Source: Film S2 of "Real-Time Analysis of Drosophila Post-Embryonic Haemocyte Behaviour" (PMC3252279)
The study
The authors isolate circulating haemocytes (blood immune cells) from Drosophila larvae and pre-pupae, keep them ex vivo on coated glass, and film them to describe their shape, membrane activity and any movement at different life stages, on different extracellular matrices and in Rho GTPase mutants.

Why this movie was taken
It is part of the basic description of unmutated cells (control strain w1118) from white pre-pupae, on a 0.2% gelatine coating. Label-free phase contrast, 63x oil objective, single panel, greyscale; no fluorescent marker. The paper describes each cell as a centroid region (nucleus and cytoplasm) surrounded by a spread plasma-membrane region. Cells settled for 1 h at 25°C before more medium was added for filming. Stated interval is 15 s per frame; no clock or scale bar is visible. The caption says 80 frames and a cropped single cell, but this file has 111 frames and shows several cells, so total duration is unsure; the cell near the centre is probably the one meant.

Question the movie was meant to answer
How do the plasma-membrane region, the overall shape and the position of a white pre-pupal haemocyte behave over time on gelatine?

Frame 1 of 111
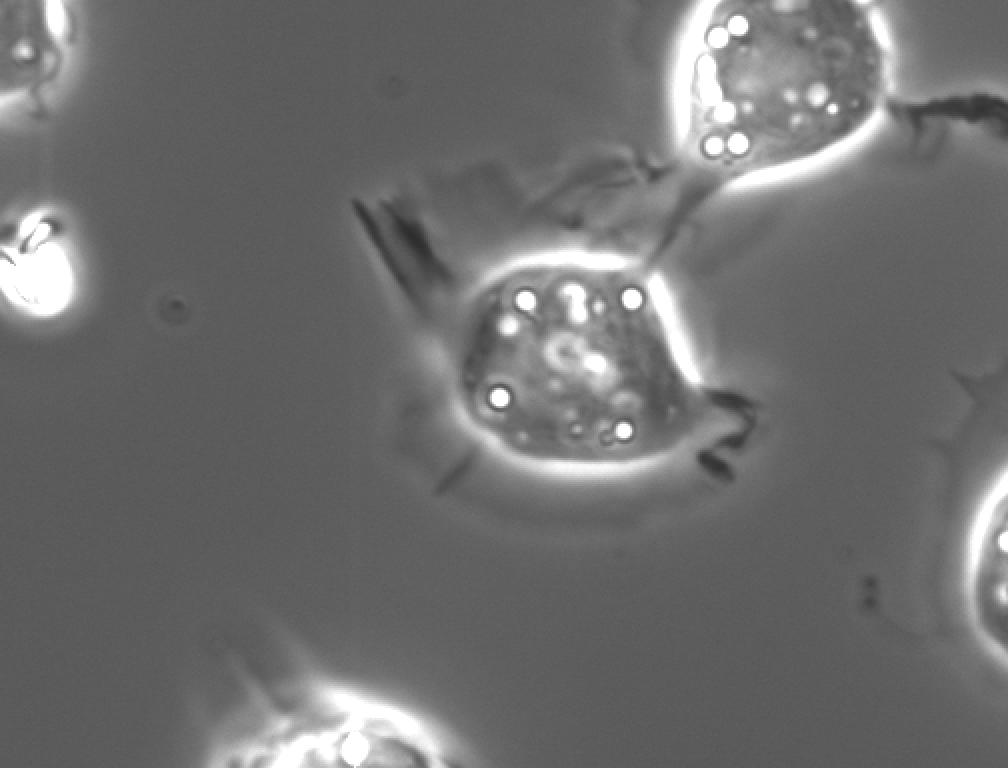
These are haemocytes, Drosophila's blood immune cells, most likely plasmatocytes, the macrophage-like class that makes up about 95% of the migratory circulating population (PMC3863427). Each has a thick central body holding nucleus and cytoplasm, ringed by a thin sheet of plasma membrane spread on the gelatine. In such cells, branched actin assembly driven by Rac and Arp2/3 normally pushes the sheet outward, bundled actin stiffens spikes, and Rho-driven myosin contraction pulls back against adhesions. Around pupariation, the steroid hormone ecdysone switches haemocytes from quiescent to motile (PMC3863427). The movie asks whether an isolated pre-pupal cell remodels its edge, changes shape or travels.

The central cell has already attached and spread: a faint, smooth skirt extends beyond its body on the side away from its upper neighbour, while a broader, wrinkled sheet spans the gap toward that neighbour and could belong to either cell. Its body is angular rather than round, suggesting tension between anchored points. Dark, straight rods cross the membrane and are probably actin-rich spikes or membrane folds; the crooked dark pieces at one corner look more like ruffles. A process links it to that neighbour, though contact or overlap can't be distinguished. Refractile inclusions, perhaps lipid droplets or phagocytic vacuoles, pack the cytoplasm. One frame cannot show whether any edge is advancing or retracting.

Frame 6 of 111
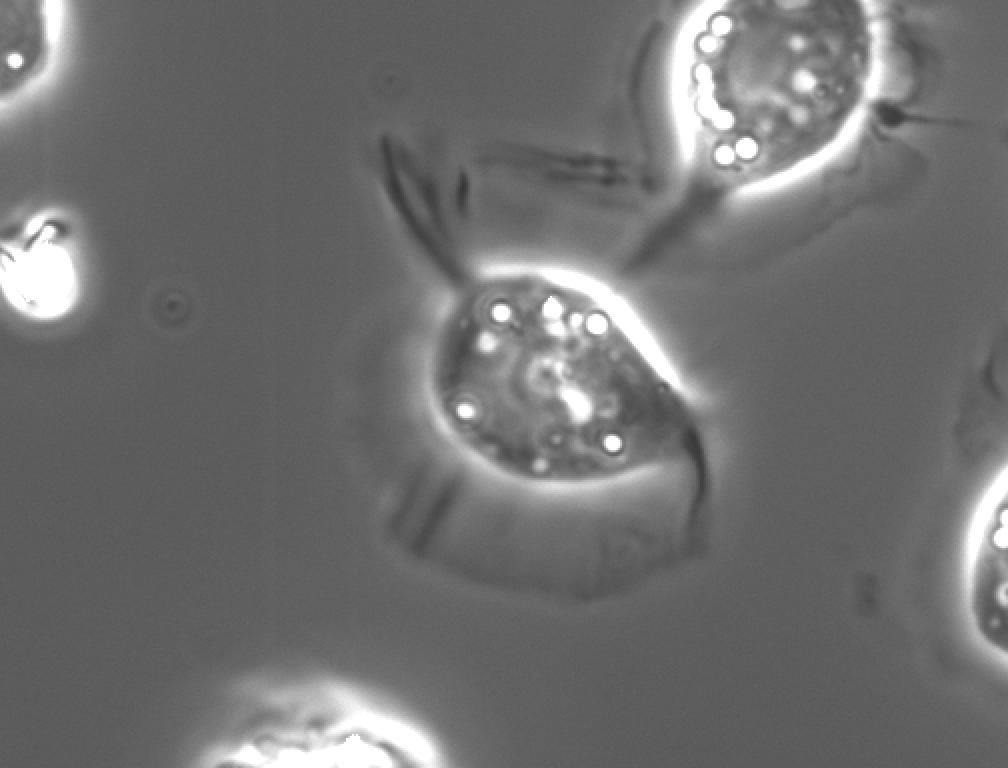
The central haemocyte is pushing its membrane sheet outward on the side away from its upper neighbour, and its body is already crawling after it. Over about 75 s at the stated interval, the skirt there has widened steadily and gained a crisper, angular margin, as expected if branched actin assembly is driving the edge forward between stiffer points. The crooked ruffles at one corner unfold and join into a single curved rod reaching the new margin, probably because the advancing sheet pulls slack membrane or an actin bundle taut. The opposite lower spike becomes a pair, so the sheet now spans two ribs.

The inclusions all shift away from the neighbour, by about a tenth of the body length, while stationary material nearby holds its place, so the whole body has begun to translocate. They move least beside the taut corner, toward which the body tapers: that corner stays anchored, so the crawl also stretches the cell. The link between the cells thickens without breaking. Folds in the sheet between them rearrange from frame to frame, and the neighbour also spreads a new sheet, so the activity isn't unique to one cell.

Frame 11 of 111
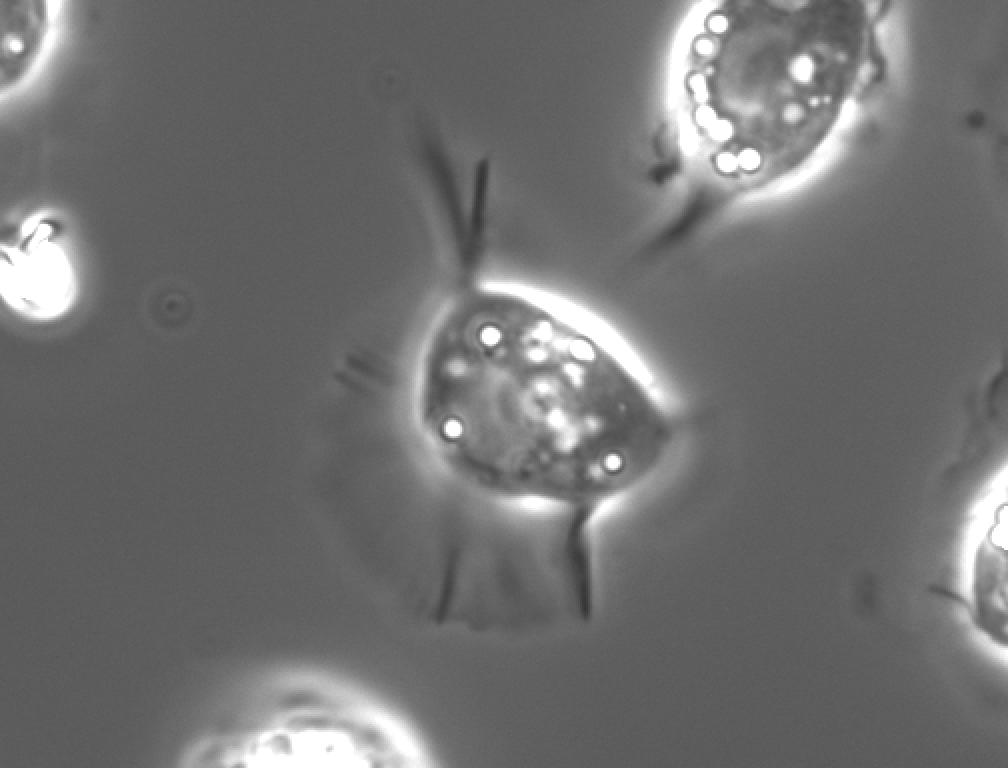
The central haemocyte withdraws one part of its membrane sheet while extending others, so protrusion and retraction run side by side. The taut corner fails first: within about 15–30 s its curved rib buckles and that side of the sheet folds inward, probably because an adhesion lets go and tension pulls in the slack membrane. The crumpled material then straightens into a spike under the body, and the fan narrows between two ribs while its outer margin still creeps forward. A faint sheet also broadens on the adjacent flank, where short new ribs appear.

The neighbour loses its sheets too, and its long folds shorten into a crooked clump, consistent with membrane collapsing along failing attachments. The joining process now tapers to an end short of the central cell, so the earlier "link" was probably the neighbour's own process. Most inclusions across the central body again shift away from that neighbour, at about the same pace as in the previous minute. Losing one corner of the sheet therefore does not slow the crawl, which probably rests on the attachments still holding elsewhere along the front.

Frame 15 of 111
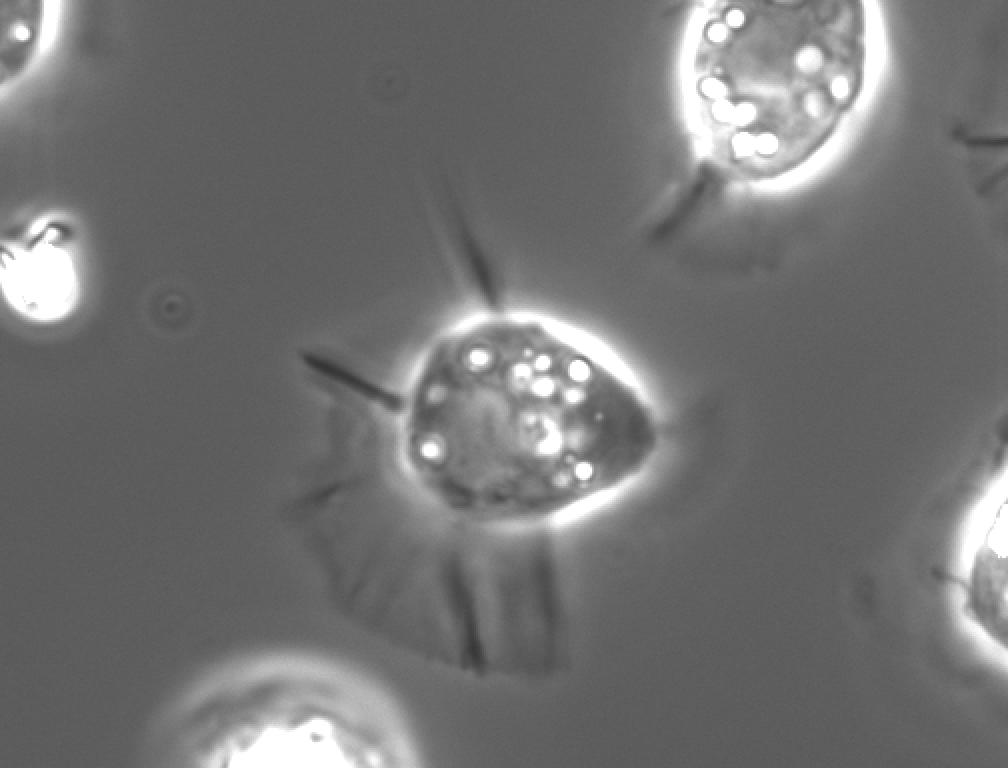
The central haemocyte keeps translocating toward its widest sheet, so the crawl has become a sustained, short-range, directed movement. Over about 60 s the fan's outer margin advances and a second lobe spreads along the adjacent flank, while the inclusions shift the same way; nearby stationary material rules out drift. Probably actin-driven protrusion gains new adhesions in front as those behind are released.

On the trailing side, one of the paired spikes collapses to its base within 15–30 s and the other thins as its root is drawn along. That end of the body rounds up, as expected when local tension drops. The side tip barely moves, apparently still anchored, and inclusions move away from it. Short flank ribs give way to one long, stiff spike, and the new lobe's margin is already notched and folding.

The neighbour moves the opposite way: its clump disappears, its process shortens, and a new sheet spreads beside it. Mutual repulsion is possible, but contact was never established.

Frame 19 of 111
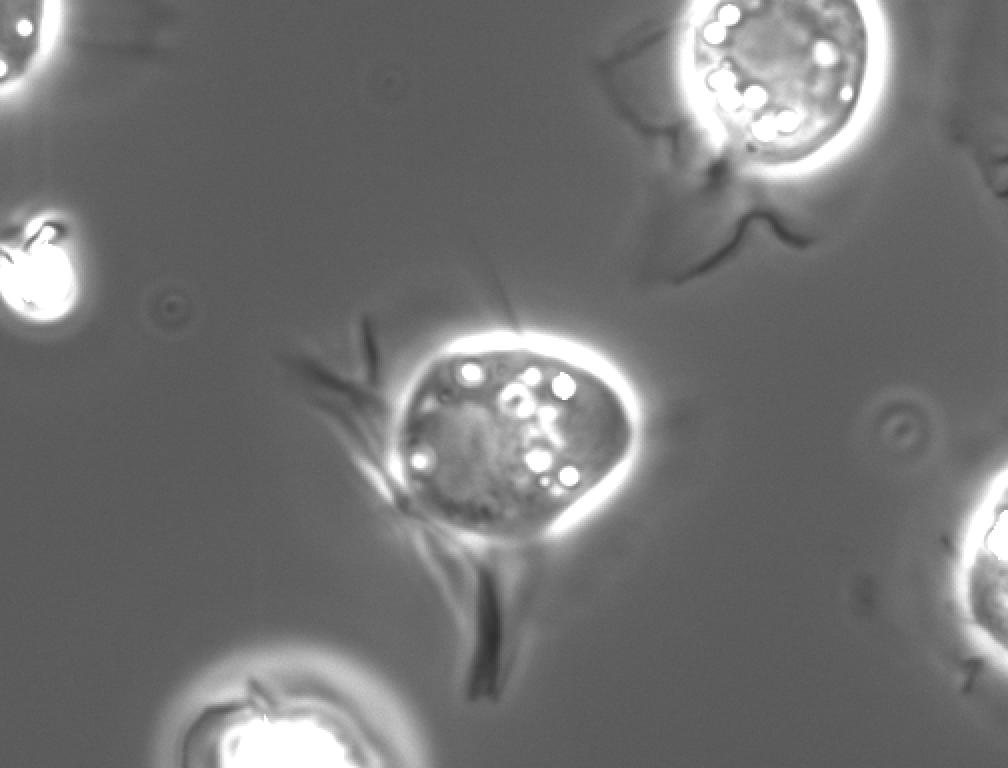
The central haemocyte loses most of the fan that had been leading its movement, yet its body keeps edging the same way. The large lobe crumples within about 15-30 s, and its margin folds back and packs into strands against the body, strung between the side spike and the lower ribs. This is probably adhesion failure under actomyosin tension, with membrane gathered up faster than it can be re-spread. The two lower ribs converge into one thick rod whose tip still holds its outward reach, so attachments there probably survive. The side spike splays, and a short new spike rises beside it.

The previously anchored side tip now retracts and rounds, and the last trailing spike thins to a thread. Inclusions shift together toward the lost fan, so rear release and pull from the surviving attachments may sustain movement without a broad leading sheet.

The neighbour spreads two new sheets with dark, folded margins, one toward the central cell, which weakens the idea of mutual repulsion.

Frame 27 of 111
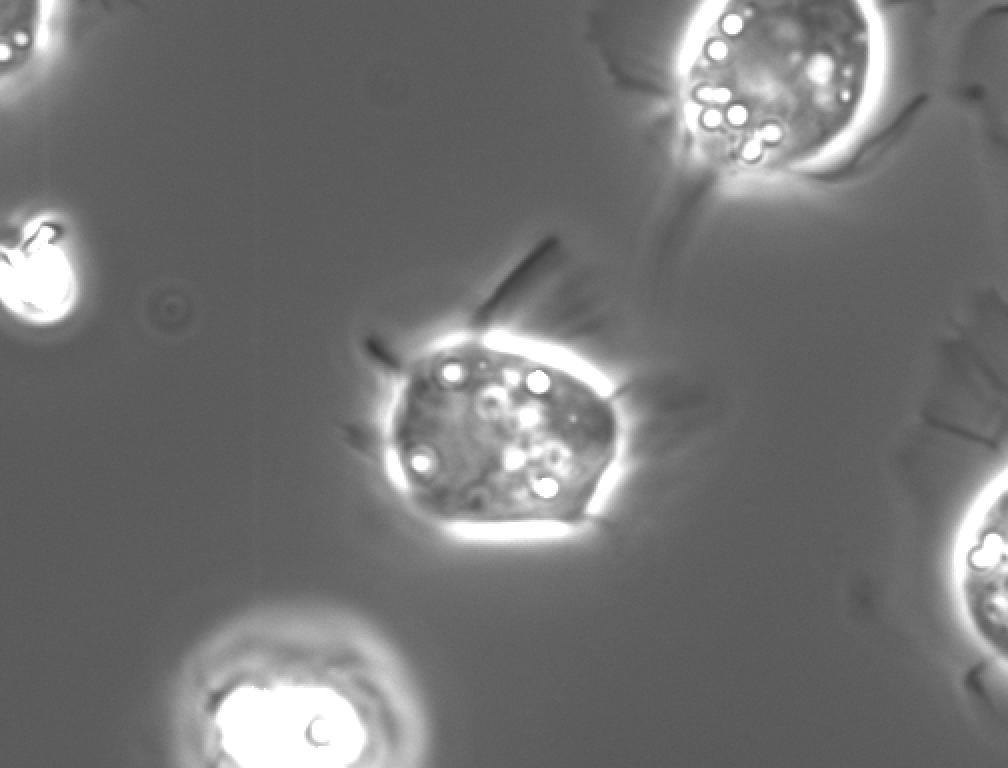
The central haemocyte switches which sides hold membrane: it withdraws the last protrusions on its leading side and builds a ribbed sheet on the flank facing its upper neighbour. The strands around the side spike vanish within about 15 s. The lower rod holds slightly longer, then folds within 30 s and swings toward the formerly trailing end, shrinking to a stub over the next minute, so the tip attachments I thought would survive gave way.

Another spike sweeps steadily around the body, its root moving too, and ends long and straight beside the new fan. Lateral spread of actin assembly, or a membrane fold sliding along the edge, could explain this.

Inclusions at the former rear still shift forward while those at the front barely move, so the body compacts and travel nearly stalls. Its straight facets between corners suggest cortical tension. The neighbour's fold swings onto its flank, and another haemocyte fans out a ribbed sheet, so remodelling is shared but not synchronised.

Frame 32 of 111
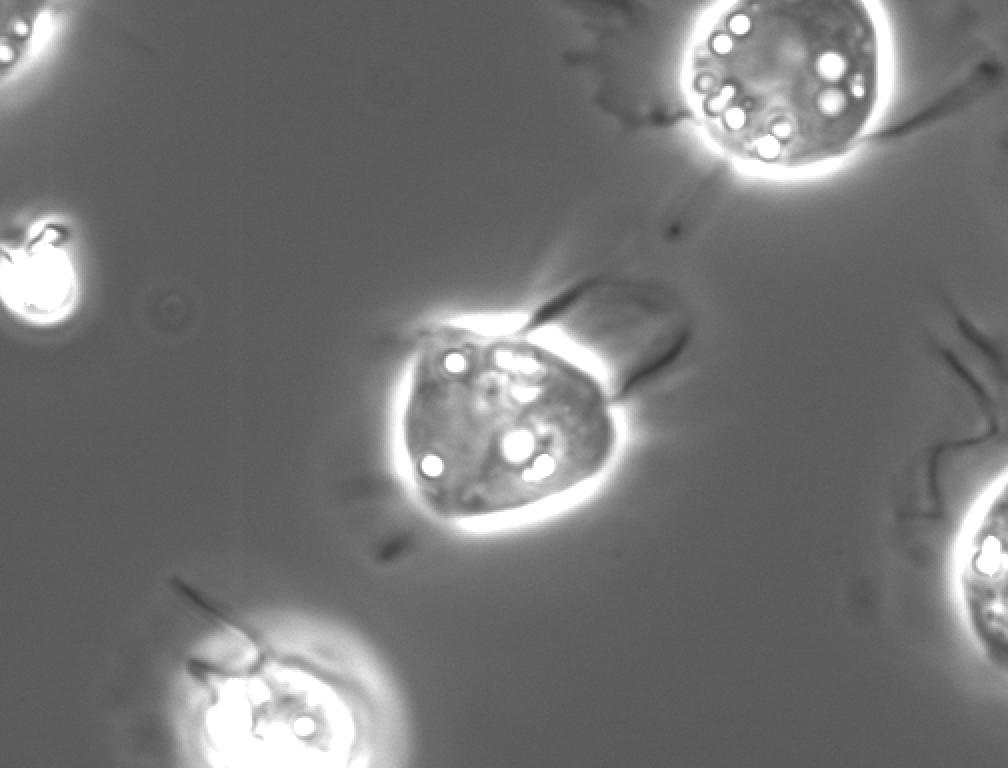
The central haemocyte gathers its new ribbed sheet into one bounded lobe toward its upper neighbour, while its cortex relaxes on the opposite flank. The long spike's root slides along the edge as the faint fan on the adjacent flank condenses into a second rib. A curved margin then joins the two tips, probably as lateral tension sweeps up slack membrane.

The opposite lower corner rounds off within about 30 s, as expected if an attachment there released. Inclusions nearest it shift most, toward the lobe, while others barely move: mainly deformation, but no longer in the earlier direction of travel. The short spike beside the lobe opens into a faint sheet, then folds against the body, and a small new protrusion appears at the former leading end.

A rounded haemocyte below raises two spikes spanned by membrane, and its body looks less refractile, possibly flattening. Another haemocyte's fan collapses into crooked strands.

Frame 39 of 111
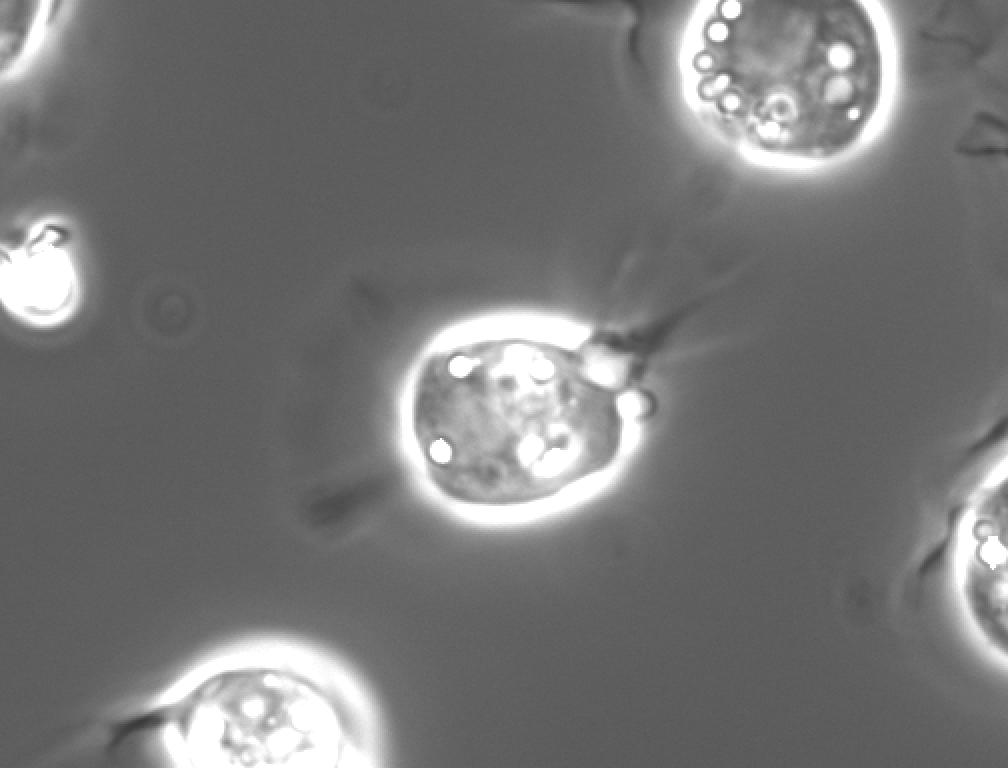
The central haemocyte reverses polarity at its edge again: it collapses the lobe facing its upper neighbour while rebuilding protrusions at the former leading end. The lobe's outer margin flattens within about 15–30 s, its ribs draw together, and by the end only a dark clump with thin trailing strands remains. Probably the tip attachments fail and tension folds the sheet back. Two refractile, rounded bulges then appear at its base; they could be pressure-driven blebs where membrane loosens from the cortex, or pockets enclosed by folding membrane. Uptake is not shown.

At the opposite end, a spike shows for only one frame, then two ribs spread and merge into a longer, broader process. The body loses its corners and becomes oval, while inclusions make small, unequal shifts, so the cell reshapes without clear travel.

The upper neighbour loses its long side process and edges slightly away. The lower haemocyte's two spikes swing together and its broad halo sharpens, supporting the flattening suggested earlier.

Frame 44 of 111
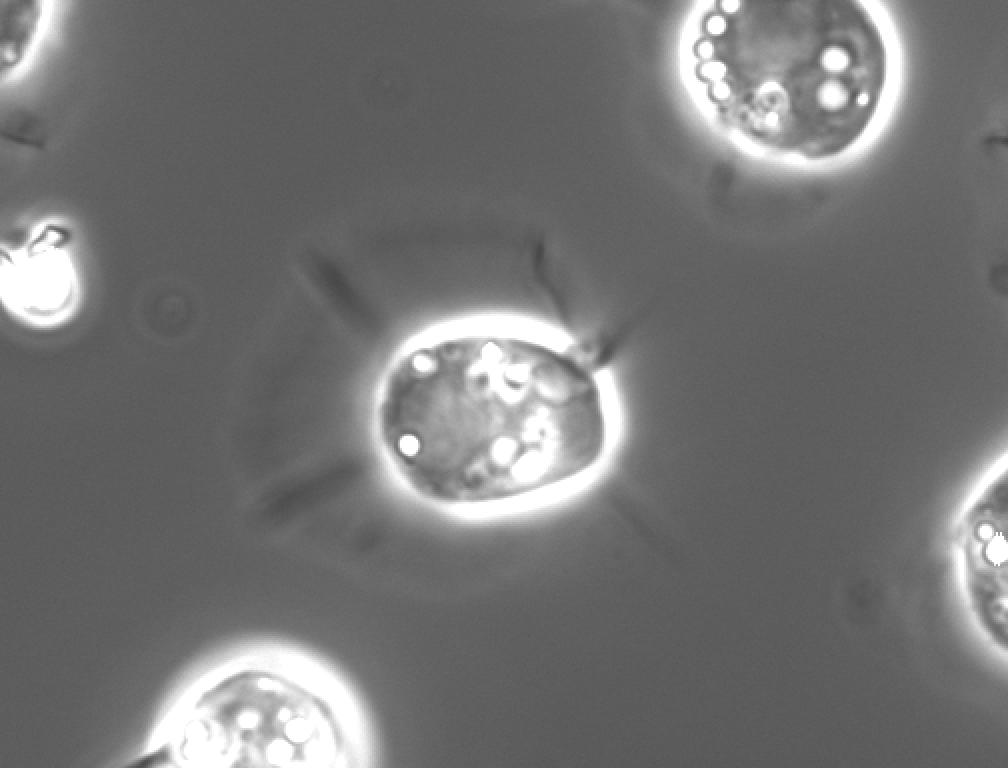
The central haemocyte resumes travel toward its former leading end, now behind a broad sheet rather than a single process. Its margin spreads around that end and along both flanks over about 75 s, with the existing lower rib reaching farther out, a stout second rib rising on the upper flank, and a fainter one starting beside the lower rib. Inclusions at front and rear shift the same way while nearby stationary material holds its place, so the whole body translocates, the front inclusions somewhat more. Actin assembly in the sheet probably provides new attachments for contractile pull.

At the rear, both bulges merge back into the body within about 15–45 s, leaving a pale region inside the cortex. That fits blebs retracting, though closing membrane pockets remain possible. The splayed strands then gather into a short tail, suggesting rear release. A separate spike sharpens, slides rearward along the edge and fades, while a thin rib rises beside the tail at the sheet's limit.

The upper neighbour spreads a faint ribbed sheet toward the central cell, as another haemocyte loses its flank folds.

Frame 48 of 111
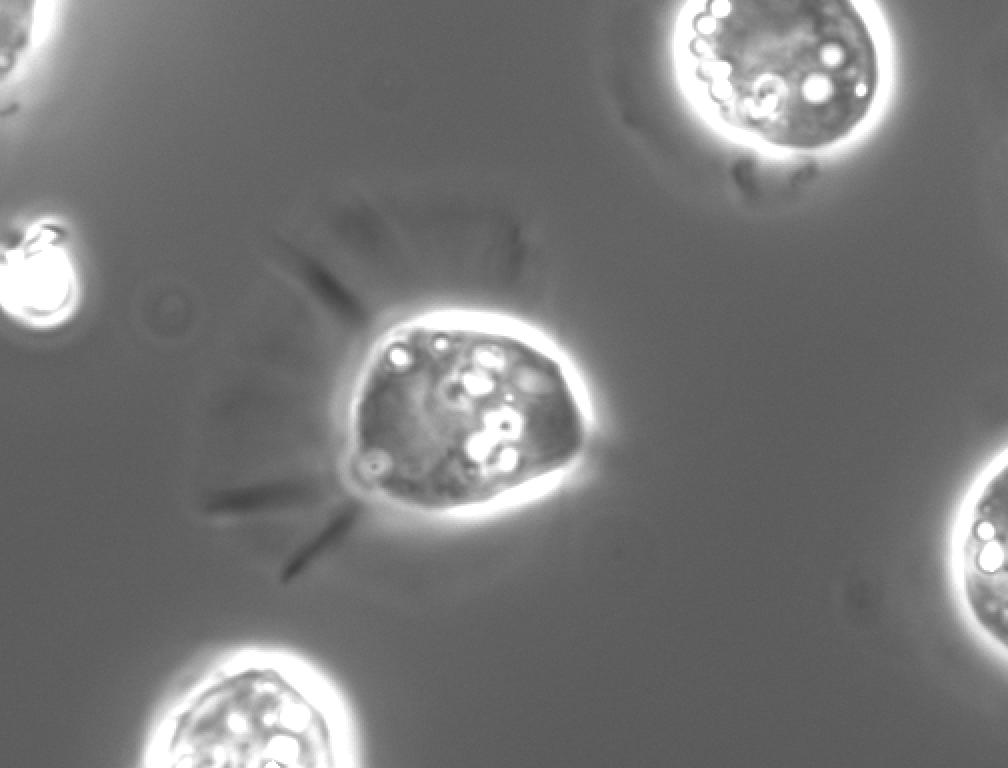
The central haemocyte sustains its travel behind the broad sheet, now with protrusion, body advance and rear release running together. Over about 60 s the sheet's margin and ribs reach farther out, and front and rear inclusions shift the same way while stationary material holds its place. A second rib lengthens and sharpens beside the lower one; the nearest inclusion moves farthest, into a new bulge at their base. The body's halo also dims along the front, so cytoplasm is probably flowing forward and thinning there, drawn by new attachments or pushed by rear contraction.

The tail swings into the neighbouring rib, thins to a thread and disappears within about 45 s. The separate rear spike sharpens, then vanishes, and the rear tapers. The pale region travels with the inclusions, so it looks more like a persistent vacuole than a trace of retracted blebs, though its origin remains unknown.

The upper neighbour curls its lower processes while spreading a faint side sheet and edging that way; the lower haemocyte loses its dark spike.

